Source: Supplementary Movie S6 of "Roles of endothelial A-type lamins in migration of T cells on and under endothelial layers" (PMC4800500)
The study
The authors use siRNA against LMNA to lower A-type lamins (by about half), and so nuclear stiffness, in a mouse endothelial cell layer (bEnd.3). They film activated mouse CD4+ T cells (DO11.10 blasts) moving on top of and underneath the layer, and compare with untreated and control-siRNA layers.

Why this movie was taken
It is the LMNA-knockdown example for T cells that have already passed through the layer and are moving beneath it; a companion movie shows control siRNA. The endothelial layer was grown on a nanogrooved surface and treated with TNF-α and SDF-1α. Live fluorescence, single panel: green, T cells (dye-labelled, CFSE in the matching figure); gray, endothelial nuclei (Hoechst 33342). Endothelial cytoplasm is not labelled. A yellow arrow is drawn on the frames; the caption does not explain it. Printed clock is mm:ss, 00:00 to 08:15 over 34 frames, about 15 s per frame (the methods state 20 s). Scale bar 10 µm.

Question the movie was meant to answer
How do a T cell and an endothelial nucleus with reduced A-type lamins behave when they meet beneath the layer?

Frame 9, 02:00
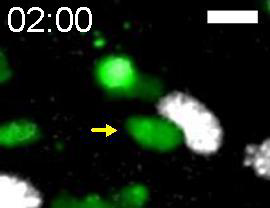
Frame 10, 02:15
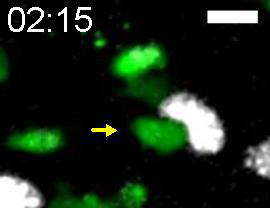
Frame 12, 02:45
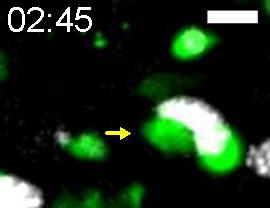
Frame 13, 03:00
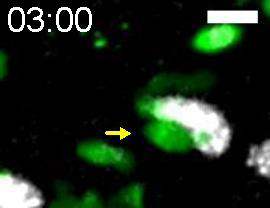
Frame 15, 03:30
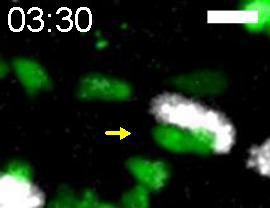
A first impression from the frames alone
The nucleus bends into a bean and then a thin hook around one T cell instead of moving aside. Seen: the oval nucleus becomes concave within one interval at 02:00, keeps a dent of about 2 µm, thins from nearly 9 to about 6 µm at the contact by 03:30 and lengthens from about 16 to 19-20 µm. Its far flank moves much less than its near flank. Known: A-type lamins resist nuclear deformation. Inferred: a crawling T cell can exert enough sideways force to reshape a softened nucleus as a whole, so beneath the layer the nucleus acts as a compliant wall. This is one nucleus, and its own lamin level is unknown.

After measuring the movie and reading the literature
T cell bends a softened endothelial nucleus
In one filmed encounter, a T cell presses into a nucleus of a blood-vessel cell layer treated to lower lamins, and the nucleus bends from an oval to a bean to a hook while also shifting and turning; the source paper made this movie to show exactly that.

This is one nucleus, and the tests that would establish cause (lamin stain of this nucleus, height of the T cell, force, repeat contacts) cannot be run on these files.

What is seen is clear. An oval endothelial nucleus, convex until 01:45, becomes concave at 02:00 where the arrowed T cell touches it. Solidity falls from 0.96 to 0.89 in two frames and then to about 0.85; the dent reaches about 2 µm, width falls from 8.2 to about 5.7 µm and length grows from 15.5 to about 18 µm. The nuclear channel alone shows it. After the best rigid alignment, shape mismatch with frame 1 reaches 0.36, against at most 0.08 in the control.

Several measurements narrow the claim. The nucleus does move aside, by about 2.3 µm after drift correction, and turns 16 degrees. By added area per minute, the metric drawn in the paper, the frames where the bean forms score 0.049-0.060, no higher than the frames just before or the control maximum of 0.054; only the later hook stage rises to 0.30, and to 0.21 once rotation is removed. That stage coincides with other T cells crossing. Dent and contact both shift from the upper-left to the lower-right half as the T cell slides, but their positions correlate only moderately (r = 0.59) and part later.

The best explanation remains a push by the T cell, because the dent starts at the contact before any other cell overlaps the nucleus. That reduced lamin is the reason is inferred. The one matching control nucleus, 0 of 1 bent, is rounder and larger, so geometry is confounded. Two nuclei with T cells on top were also not reshaped, but that is a different geometry. Knockdown nuclei can be bean-shaped in layers without visible T cells, although this one was oval until touched. The group-level support comes from the authors: 25-30 per condition, with overlapping distributions.

The finding is already in the source. Fig 8B prints these frames, Fig 8D draws an oval turning into a bean and plots deformation, and the text says T cells under knockdown layers pushed and deformed nuclei. Searches found no closer independent report. What is left is a set of dimensions for one nucleus and a partial relaxation whose completion is not filmed. It scores low because it is the movie's stated message.

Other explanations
1. Endothelial remodelling or existing lamin-related distortion, with the T cell filling the space: about 10%. For: bean or crescent knockdown nuclei appear in layers imaged without visible T cells (Fig 2C, Fig 3E, Fig S4A). Against: this nucleus was a convex oval until contact, and the dent began at the T cell.
2. Other T cells: about 30% as contributors, about 5% as the main cause. For: bright cells cross at frames 12-13 and the largest shape change is at frames 12-16; a dim cell lies along the upper flank. Against: the bean at frames 9-11 comes first.
3. Nuclear geometry instead of lamin level: about 35% as a contributor. The S6 nucleus is about 8 by 15.5 µm (100 µm2), the control about 13 by 16 µm (170 µm2). A round nucleus also hides rotation. One pair cannot separate this.
4. Rotation, threshold, saturation, drift or overlay artefact as the whole effect: about 3%. Rotation accounts for about a third of the peak per-minute value, but the shape change survives rigid alignment, three thresholds, the red channel and drift measurement.

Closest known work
Nearest: PMC4800500 (source, opened): same movie, phenomenon and proposed mechanism, with group statistics. Left as new: only the dimensions of one nucleus and its partial relaxation.
PMC5810271 (opened at nucleus passages): T cells crawling under endothelium deform cytoplasm; nuclei described as too stiff for them to deform, citing the source; no lamin knockdown in the passages read.
PMC8167051 (opened at nucleus passages): neutrophils beneath endothelium navigate focal adhesions; a different obstacle, and the passages read do not report endothelial nuclear bending.
PMC9376816 (opened at selected passages): nuclei indent around microposts; Lmna-null nuclei become entangled. The nucleus is that of the migrating cell and the obstacle is a rigid post.

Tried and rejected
Phase correlation for drift returned near zero, dominated by fixed crop edges; replaced by template matching on neighbours. Debris tracking failed when bright cells entered its window. S5 at threshold 60 breaks up the dim nucleus and gives false dents of 2-3 µm; thresholds 25 and 40 used. The automated T-cell contact fraction in S5 read near zero although contact is visible, so it was not used; contact was judged by eye. The per-minute metric did not separate bean formation from control. Rotation removal lowered the peak. Dent-contact correlation was moderate and contaminated after frame 22. S2 and S3 kept solidity of about 0.97-0.98, except S3 frame 1 at 0.946 where a T cell overlaps the end; those T cells are on top, so this does not test sideways pushing.

